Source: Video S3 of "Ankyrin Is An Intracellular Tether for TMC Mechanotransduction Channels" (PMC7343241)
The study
The authors ask which proteins TMC-1 channels need for touch sensing in C. elegans neurons and muscles. One candidate is UNC-44, the worm's only ankyrin. To remove it from chosen cells, they used CRISPR/Cas9 to make a strain with loxP sites and a GFP tag in the endogenous unc-44 gene; Cre recombinase can then cut the gene out.

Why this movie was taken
It is the control for that tool, an edited animal before recombination, with no Cre. One worm is filmed in greyscale transmitted light, with no fluorescence shown, on what appears to be an agar plate. The study used young hermaphrodites. The surface in view differs between the first and last frames. Many frames are repeats (about 457 distinct of 1828). Frame interval and scale are not given.

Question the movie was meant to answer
How does a worm carrying the edited unc-44 gene look and move?

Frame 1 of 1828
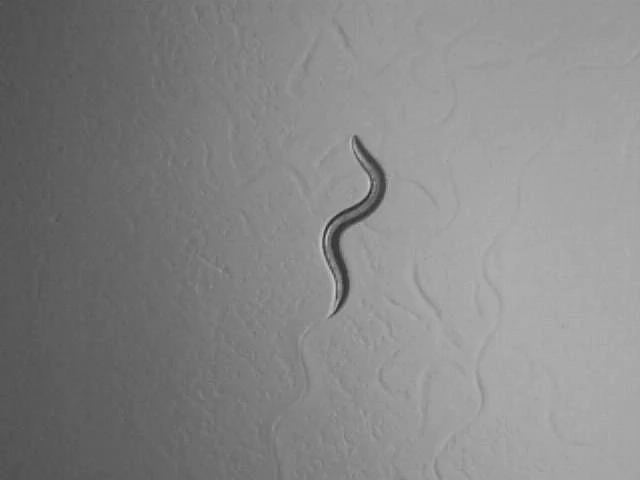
The animal crawls by passing dorsoventral bends along its body, and this control asks whether that machinery still works when its only ankyrin gene carries loxP sites and a GFP tag. A worm on agar normally lies on its side. Cholinergic motor neurons contract the body-wall muscle on one side while GABAergic neurons relax the other, and stretch feedback helps each bend trigger the next one behind it. The muscles pull against a pressurised, elastic body, and the cuticle grips a shallow groove in the agar. Ankyrins anchor membrane proteins to the spectrin cytoskeleton, and in other studies unc-44 mutants have misrouted axons and are severely uncoordinated. With no Cre, the edited gene should still make UNC-44, so a poor crawler here would suggest that the edit itself does harm.

In this frame the worm holds a smooth S of alternating bends, without kinks or coiling, and its body is slender with no obvious deformity. The blunter end is probably the head. A sinuous track leads away from the pointed tail, so the worm has probably just crawled forward, its body following the path its head laid down. That fits working motor circuits, but a single posture cannot show speed or wave propagation.

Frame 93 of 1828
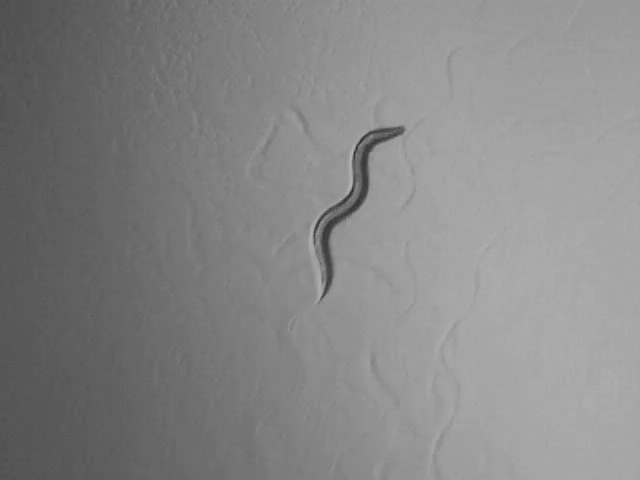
The worm crawls forward by starting bends at its head and handing them back along the body, so the motor circuit does drive a travelling wave. The blunter end leads throughout, confirming it as the head. The head swings to alternate sides, and over about one and a quarter undulations each new bend passes tailward in order. Against fixed marks in the agar, since the field shifts with the worm, it advances roughly half a body length, and its path already curves gently, by about 15 degrees per undulation. A bend that began just behind the head stays nearly in place on the plate and ends up near the tail, so the cuticle slips little.

In other studies, B-type motor neurons drive forward crawling, exciting muscle on one side while inhibition relaxes the other. The even handover suggests that pathway is intact here, with no coiling or stalling, and so argues against gross damage from the unc-44 edit. Subtle defects and touch sensing remain untested.

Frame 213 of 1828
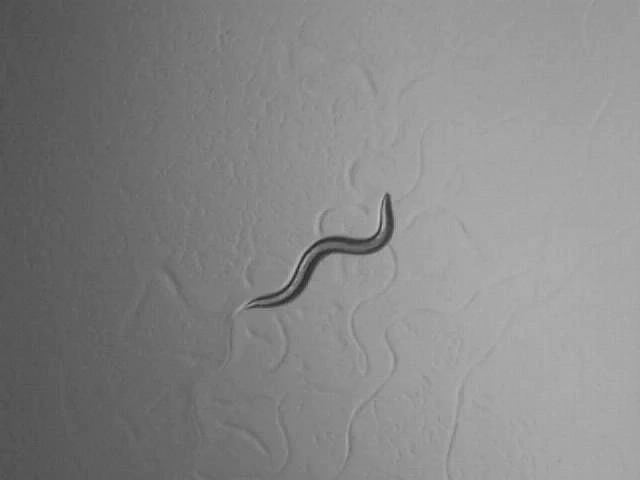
The worm keeps crawling forward without a reversal, pause or deep turn, and it curves more strongly toward the side it was already turning to: its long axis rotates by roughly 25 degrees. The head completes about one and a half side-to-side swings, and body postures one swing apart nearly match, so the rhythm is regular. Measured against old tracks in the agar, the animal gains about three-quarters of a body length, and its tail leaves a fresh curved groove along the path the body took, which again fits little slip.

The turn is gradual, spread over successive bends. In other studies, such steering comes from slightly stronger head and neck bending to one side, dorsal or ventral, while the body carries each bend tailward. That probably applies here, although a chance asymmetry could also curve the path. Either way, this animal with the edited unc-44 adjusts direction while its wave stays coherent, unlike the severe incoordination described for unc-44 mutants.

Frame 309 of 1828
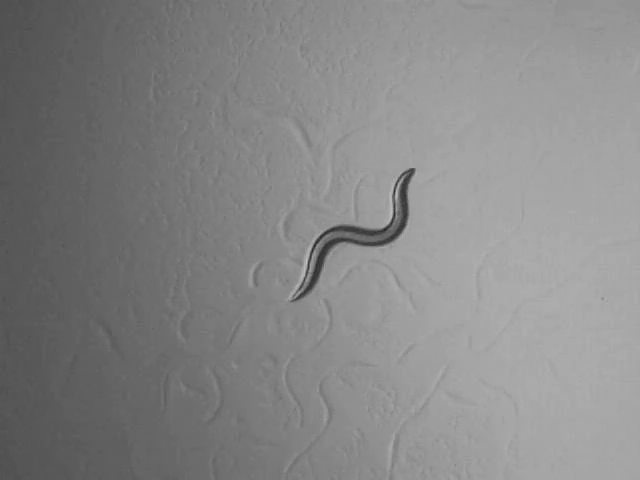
The worm keeps crawling forward with an unbroken wave, now on a nearly steady heading, so the steering seen earlier has largely stopped. Its head swings to one side, bends strongly back to the other and returns, a little over one full cycle. The bend that lay behind the head reaches the tail, and the next one, made on the opposite side, has already passed mid-body as the animal advances about 0.7 of a body length across the agar. That is most of one wavelength per cycle, and the tail again draws a groove along the body's path, so the cuticle slips only a little.

Both sides of the body bend to a similar depth. Most motor neuron cell bodies lie ventrally, and dorsal muscle is reached by axons that cross through commissures; in other studies, unc-44 mutants misroute axons. Balanced bending therefore suggests that enough of these axons reached their targets, probably because the edited gene still supplies working UNC-44. It is indirect evidence, since neither axons nor the protein are visible here.

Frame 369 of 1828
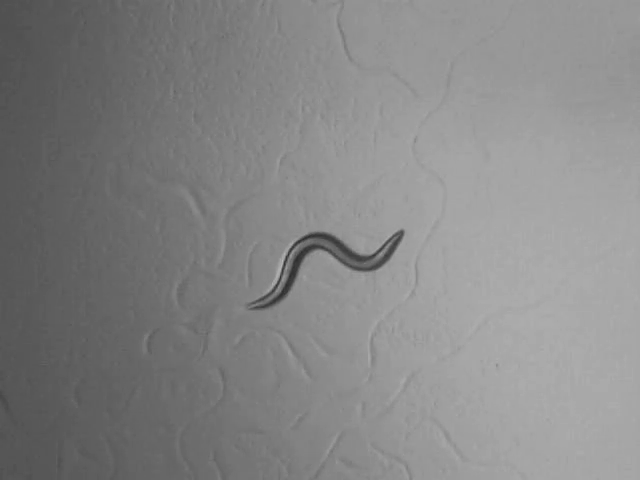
The worm starts steering again while it keeps crawling forward: over nearly one undulation its head makes a deep swing to one side and returns, and the long axis rotates roughly 20 degrees toward the side of that swing. Because the head is at almost the same phase at both ends of the interval, the rotation is probably a real change of heading.

The body inherits this bend. The bend starts just behind the head, deepens, and then stays nearly fixed against the old tracks while the animal slides through it by a little under half a body length, so it shifts tailward to about mid-body. In other studies, B-type motor neurons sense curvature in front of them and bend their own segment the same way, so a change made by head motor neurons spreads backward. That relay is probably working here, which qualifies my earlier note: bending is balanced when the worm goes straight, but can be biased when it turns.

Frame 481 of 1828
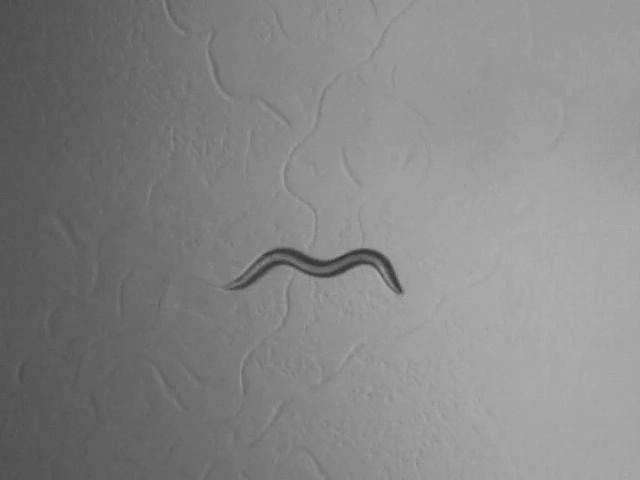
The worm keeps turning as its rear follows the head's path, and its undulations become tighter. It crawls forward for about one and a half head swings and gains about two-thirds of a body length against the old tracks. The deep mid-body bend slides out through the tail, and between matching head phases the long axis rotates about 20 degrees toward that bend's concave side. Part of this rotation is the body catching up with a turn the head had already made.

The head is also still steering. Bends toward the inside of the turn stay deep, while the opposite bends become shallower, so the head swings further to one side than to the other. The bends also sit closer together, so more of them fit along the body. Drive to the muscles on the outer side has probably weakened, though a change in grip on the agar could contribute to the shorter spacing. In other studies, mechanical load shifts wavelength through stretch feedback.

The head crosses an old track without pausing or following it. The wave stays coherent while its shape changes, so in this animal the edited unc-44 still permits a flexible gait.

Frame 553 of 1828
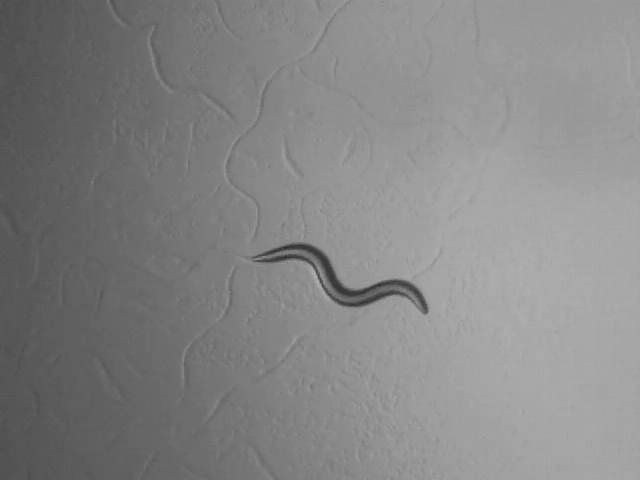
The worm makes another correction to its heading while crawling forward, and its bends deepen again, so the shallower, tighter gait in my last note lasted only about a cycle. Its head swings until it points almost square to the body axis, sweeps to the other side and returns to nearly the same phase. Over that one undulation the long axis rotates roughly 15 degrees toward the first, deeper swing, while the return swing adds only a partial counter-turn.

The deep bend behind the head stays nearly fixed against the old tracks and ends up in the rear third as the animal slides through it by a little under half a body length. In other studies, SMD head motor neurons drive such bends, and GABAergic RME neurons limit their depth. Here that balance probably shifts from swing to swing, although the trigger is not visible. The body copies a deep head bend as faithfully as a shallow one, again fitting working motor circuits in this edited animal.

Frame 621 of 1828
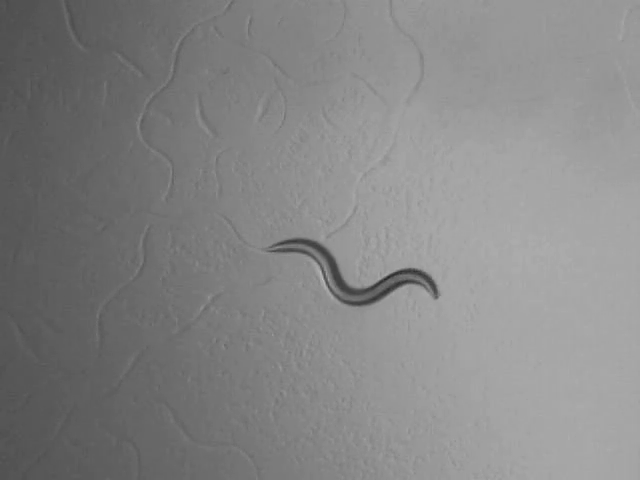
The worm balances its steering over this undulation and holds its course. Its head makes a deep swing to one side, an equally deep swing to the other, and is bending back at the end. The long axis tilts with each swing, but at matching head phases it differs by only a few degrees. The return swing cancels the first, unlike the last cycle, which fits my guess that head-muscle drive is adjusted from swing to swing.

The bend behind the head stays nearly fixed against the old tracks and reaches the rear third as the animal gains about half a body length. The opposite bend following it is deeper than its counterpart a cycle earlier, so the body copies the stronger return swing too.

Forward crawling still runs without a reversal. In other studies, AVB interneurons sustain this state through gap junctions with B-type motor neurons, while AVA drives reversals. AVB drive probably dominates here, so the edited animal maintains forward crawling as well as coordination.

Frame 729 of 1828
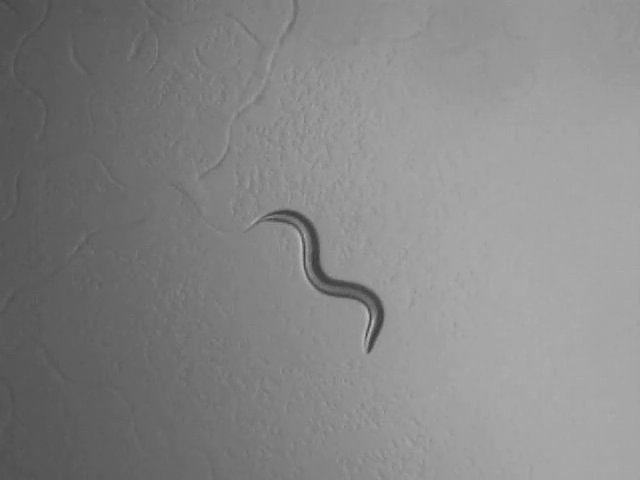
The worm resumes steering, and more strongly than before, as it crawls forward, because its head again bends unequally. It makes a deep swing to one side, then a return bend only about half as deep that undoes little of the turn, and finally bends back to the first side. Between matching head phases the long axis rotates roughly 30 degrees toward the deep swing. The last cycle's balance therefore did not persist.

The deep bend stays nearly fixed against the old tracks and ends near the tail, so the posterior motor circuit still inherits what the head does. The animal gains about 0.65 of a body length over little more than one undulation. Its rhythm has slowed: one head cycle takes about 100 frames, against roughly 75 in each earlier cycle. In other studies, premotor interneurons and food-sensing dopamine neurons tune crawling speed; reduced drive or changed surface resistance could explain the slowing. The wave stays coherent at the lower pace, so the slowing does not point to incoordination from the unc-44 edit.

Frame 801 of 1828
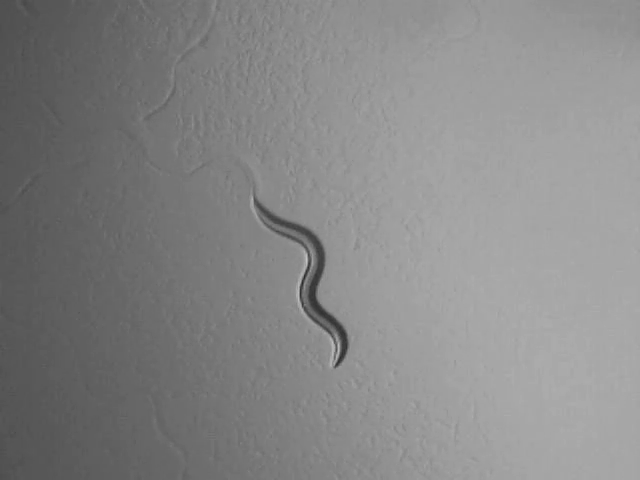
The worm turns again toward the same side as in the last cycle while it keeps crawling forward, and its rhythm stays slow. Its head comes off the deep swing to that side, makes a weaker swing to the other, and is bending back without yet regaining its former depth. The long axis rotates by roughly another 20 degrees. Two successive turns in one direction qualify my earlier idea that drive shifts swing by swing: here the bias probably persists across cycles. In other studies, RIA interneurons combine sensory input with feedback about head bending, biasing SMD motor neurons toward one side; no stimulus is visible here.

The deep bend stays almost fixed against the old tracks and passes mid-body as the animal slides through it by about a third of a body length, the slowest progress so far.

The slowing has therefore outlasted one cycle. The animal has moved onto agar with few old tracks, so a change in food or surface may have lowered its forward drive, although the cause is not visible. Each bend still passes tailward in order, so the slower pace is not incoordination. Without a wild-type worm beside it, whether the unc-44 edit contributes cannot be judged.

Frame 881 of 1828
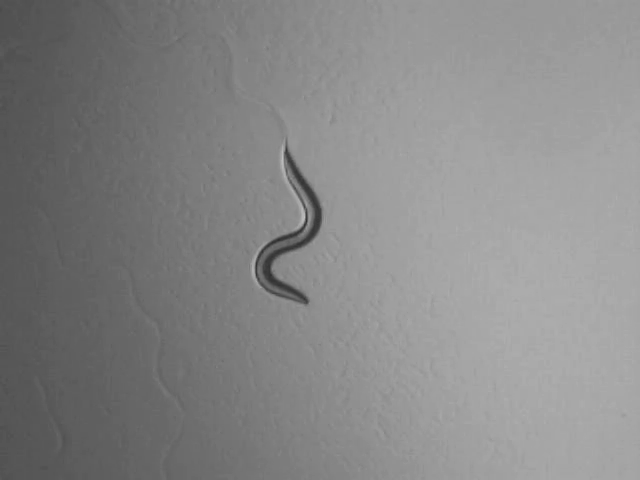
The worm deepens its bending on both sides while still crawling forward, so the one-sided bias of the last two cycles no longer holds. Its head first swings deeply toward the side it had been turning to, almost square to the body. It then curls back through an even deeper bend and ends pointing well to the other side. Since that return swing is unfinished, the net change of heading cannot yet be judged. Head-muscle drive has probably strengthened on the other side; this could begin a counter-turn.

The first bend stays nearly fixed against the agar and lies behind mid-body after about half a body length of advance. The head rhythm is still slow, as in the previous two cycles, but ground speed has recovered. Deeper bends may lengthen this cycle, yet they cannot explain why the earlier, shallower ones were slow too.

Deep bends stretch axons along the convex side. In other studies, axons lacking β-spectrin, which ankyrin links to membrane proteins, break under movement strain. Here coordination survives strong bending, an indirect sign that this scaffold still works in the edited animal.

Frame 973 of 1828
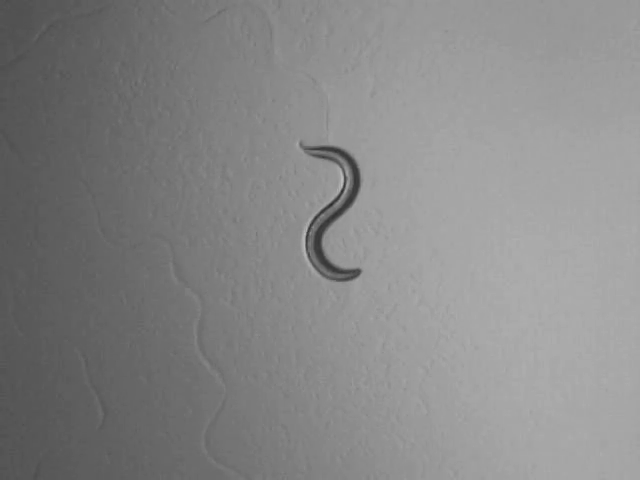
The worm switches from forward to backward crawling, its first reversal in the frames followed here. It first advances nearly a third of a body length while the head swings over to the other side. It then slides back about as far, leaving the head near where it began. The tail now leads: it leaves its own groove, pushes onto fresh agar and makes a deep new bend, while the bends in front shift toward the head. They stay nearly fixed against the old tracks, so grip holds in reverse.

In other studies, AVA interneurons take over from AVB and recruit A-type motor neurons, whose posterior members can start backward waves. That switch probably happened here. The field shifts just before the reversal, but about 26 similar shifts kept the animal in view during the forward run without making it back up. A jolt to touch neurons is therefore possible but weakly supported, and the reversal may be spontaneous.

The reversal interrupted any counter-turn. It also shows that the backward motor circuit works in this edited unc-44 animal.

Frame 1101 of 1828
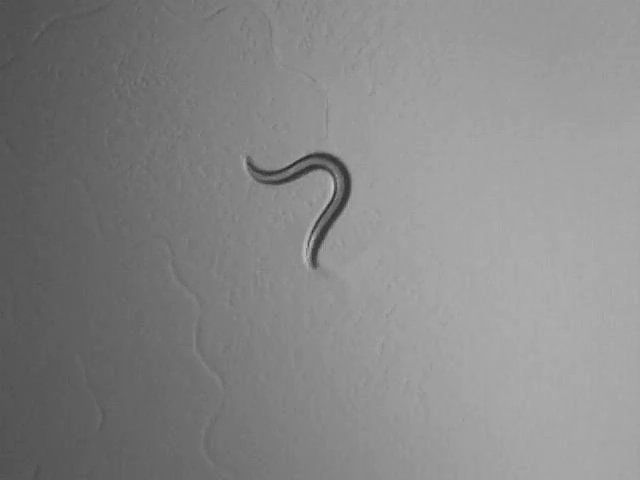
The worm changes direction twice: it resumes forward crawling, slows, then backs up again, so its motor circuit is switching between two opposite states. First the head completes its deep swing, so the interrupted counter-turn resumes; it then bends to the other side, and the body advances about a third of a body length. Progress nearly stalls, then the tail leads the animal back by about half a body length in less than half the time. The bends stay nearly fixed against the agar during both runs, so the wave reverses without losing grip. The tail makes a new bend on fresh agar, and the bend ahead of it shifts toward the head.

In other studies, AVB and AVA inhibit each other, and AVA activity scales with reversal strength. Stronger AVA drive probably explains this longer, faster reversal. The field is still at its onset, so no plate jolt is evident and it may be spontaneous, although an unseen stimulus is possible. Both transitions stay orderly in this edited unc-44 animal.

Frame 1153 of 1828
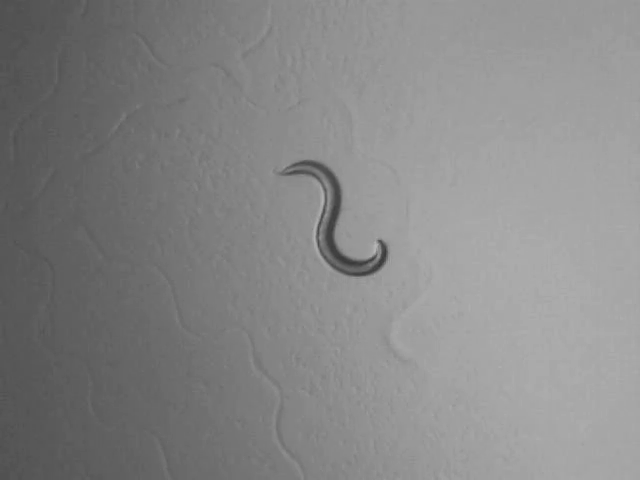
The worm extends its reversal by roughly another two-thirds of a body length, then slows as its head curls into a deep hook, so it may be preparing a sharp turn. The tapered tail keeps leading and makes two new bends on opposite sides, while the blunt head retreats and leaves a curved groove. The bends stay nearly fixed against the agar and pass toward the head, as a backward wave should.

At first the head follows the body's path without swings of its own. It then leaves that path and bends until its tip points back toward the tail, on the same side as the bend arriving from behind. In other studies, tyramine from RIM suppresses head swings during reversals, and long reversals often end in a deep ventral turn driven partly by SMD and RIV neurons. That sequence probably applies here, but the ventral side cannot be identified and no turn is complete. Sustained backward coordination again argues against harm from the unc-44 edit.

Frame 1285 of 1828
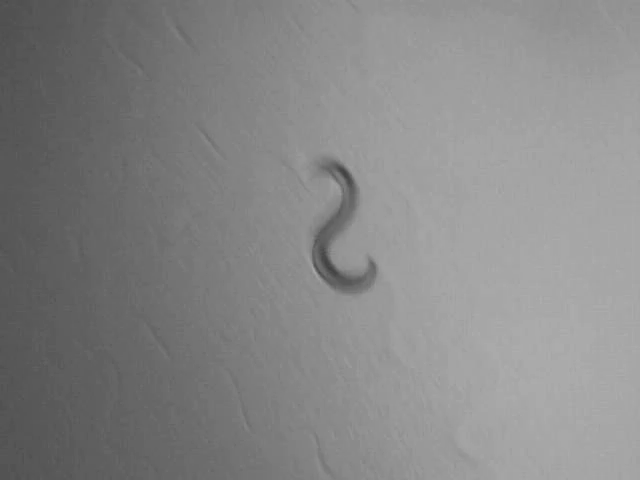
The worm closes its head hook into a loop twice, but no turn follows: it stalls, opens the loop and keeps backing up. The head touches the body, springs partly open, closes again into a wider loop, and then straightens for good. During this the body slides forward by about a tenth of a body length, so its tail draws slightly back from its groove. Afterwards the head trails along the body's path, and by the end it has hooked again to the same side. My last note read the first hook as preparation for a sharp turn; the animal began one but did not complete it.

The tail then makes fresh bends on opposite sides, and older bends stay nearly fixed against the agar, so the backward wave resumes over roughly another two-thirds of a body length. Forward drive probably started and was overridden, with AVA drive outlasting a burst in the turning neurons. The field shifts come after backing resumed, so a jolt could have prolonged the reversal but not restarted it.

Persistent coiling would raise concern about the unc-44 edit. This loop is brief and resolves smoothly, and similar loops occur in normal escape turns, so it is weak evidence of a defect.

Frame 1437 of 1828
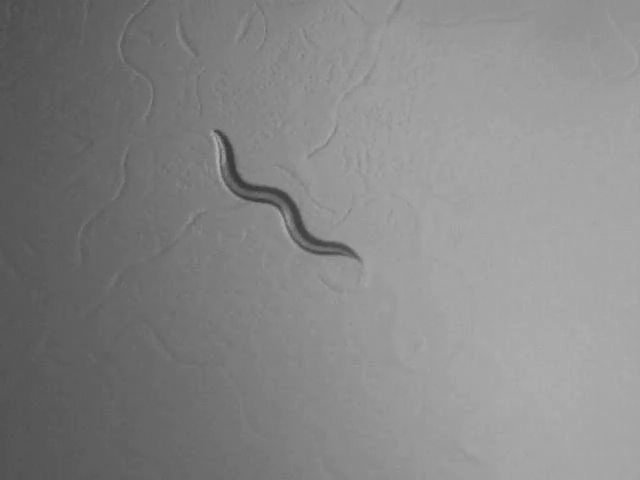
The worm ends its reversal with a complete sharp turn: the second head hook closes into a loop, the head slides across the body, and forward crawling resumes in nearly the opposite direction. The tail is drawn through the same loop, leaving a rounded groove, so the body copies even this extreme bend with little slip. Shallower alternating bends follow, and the animal moves off with its head leading.

In other studies, RIV and SMD neurons drive deep, usually ventral turns as AVA activity falls, and turns that cross the body can rotate the animal more than 180 degrees. Here forward drive probably took over this time, unlike after the first loop. The hooked side may be ventral, but I cannot confirm it.

My earlier reading of head hooks as turn preparation was therefore right for this second hook. Entering and leaving so tight a loop without persistent coiling argues further against harm from the unc-44 edit.

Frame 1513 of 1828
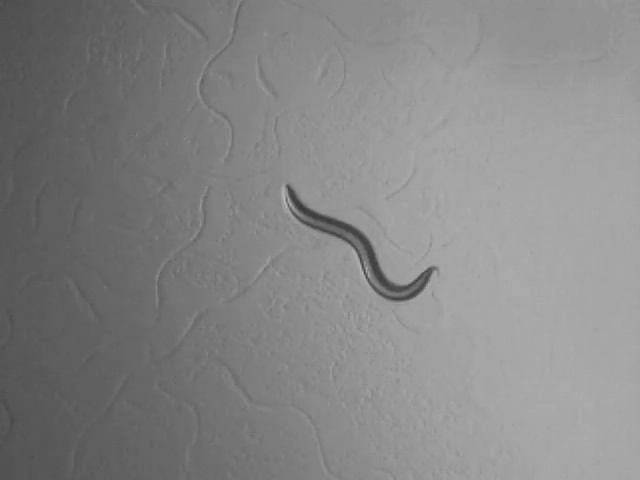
The worm starts a third reversal, so the forward run after its sharp turn proves short. At first the head makes one deep swing and begins to return, but the animal gains only about a fifth of a body length, slower than in its earlier steady cycles. It then backs up about as far in roughly half the time. The tail leaves the groove of its own loop and makes a deep bend on fresh agar, while the last head bend flattens and the bend behind it, nearly fixed against the old tracks, comes to lie closer to the head.

The AVB-driven forward state was probably weak, letting AVA regain control. Progress was already slow before any disturbance, which favours a spontaneous switch. In other studies, plate taps excite MEC-4 touch neurons, which can trigger reversals. The field does shift just before backing starts, but most such shifts earlier, during forward crawling, were followed by no reversal, so a jolt is possible but not needed. Frequent reversals alone do not suggest harm from the unc-44 edit, because each wave remains orderly.

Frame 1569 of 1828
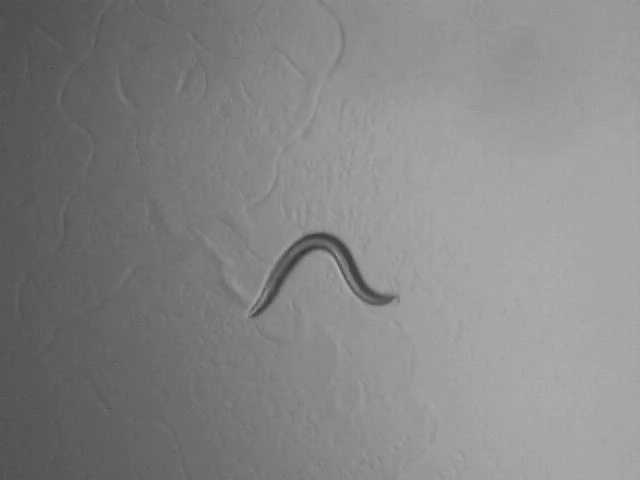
The worm sustains its third reversal, backing up roughly three-quarters of a body length, so the switch reported in the last note has become a full backward run. The tail makes a deep bend to one side on fresh agar and begins another to the other side. The earlier deep bend stays nearly fixed against the old tracks until it leaves through the head, which trails along the body's path and presses a groove.

The animal covers ground faster than in its steady forward cycles. In other studies, AVA also excites posterior A-type motor neurons, which can generate rhythm themselves; strong AVA drive probably sets this pace. Backing was well under way before the brief defocus and does not pause across it, so a jolt there could have prolonged the run but not started it.

This time the head has not hooked, consistent with the tyramine suppression mentioned earlier, and no turn has begun. A complete, alternating backward wave again argues against gross harm from the unc-44 edit.

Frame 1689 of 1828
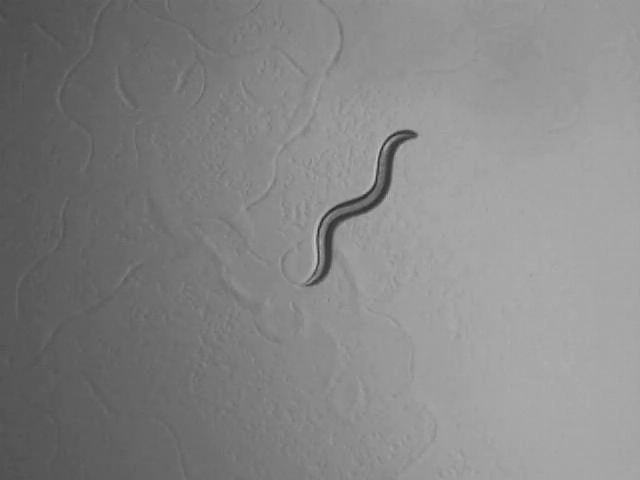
The worm ends its third reversal with a sharp turn, this time passing from hook to forward crawling without the stall that interrupted its first loop. Its head hooks toward the concave side of the mid-body bend as backing fades, slides across the body and leads away. The loop stays nearly fixed on the agar while the tail is drawn through it, leaving a rounded groove, and the long axis turns by more than half a circle.

In other studies, tyramine released during reversals also acts through the receptor SER-2 on GABAergic VD neurons, reducing inhibition of ventral muscle and deepening the turn. That relaxation probably helps here, if the inside of the loop is ventral.

The animal then covers roughly three-quarters of a body length, faster than in its early steady cycles, as shallower alternating bends replace the loop. Forward drive has probably recovered strongly. Repeating the whole reversal-to-turn sequence without persistent coiling argues against gross harm from the unc-44 edit.

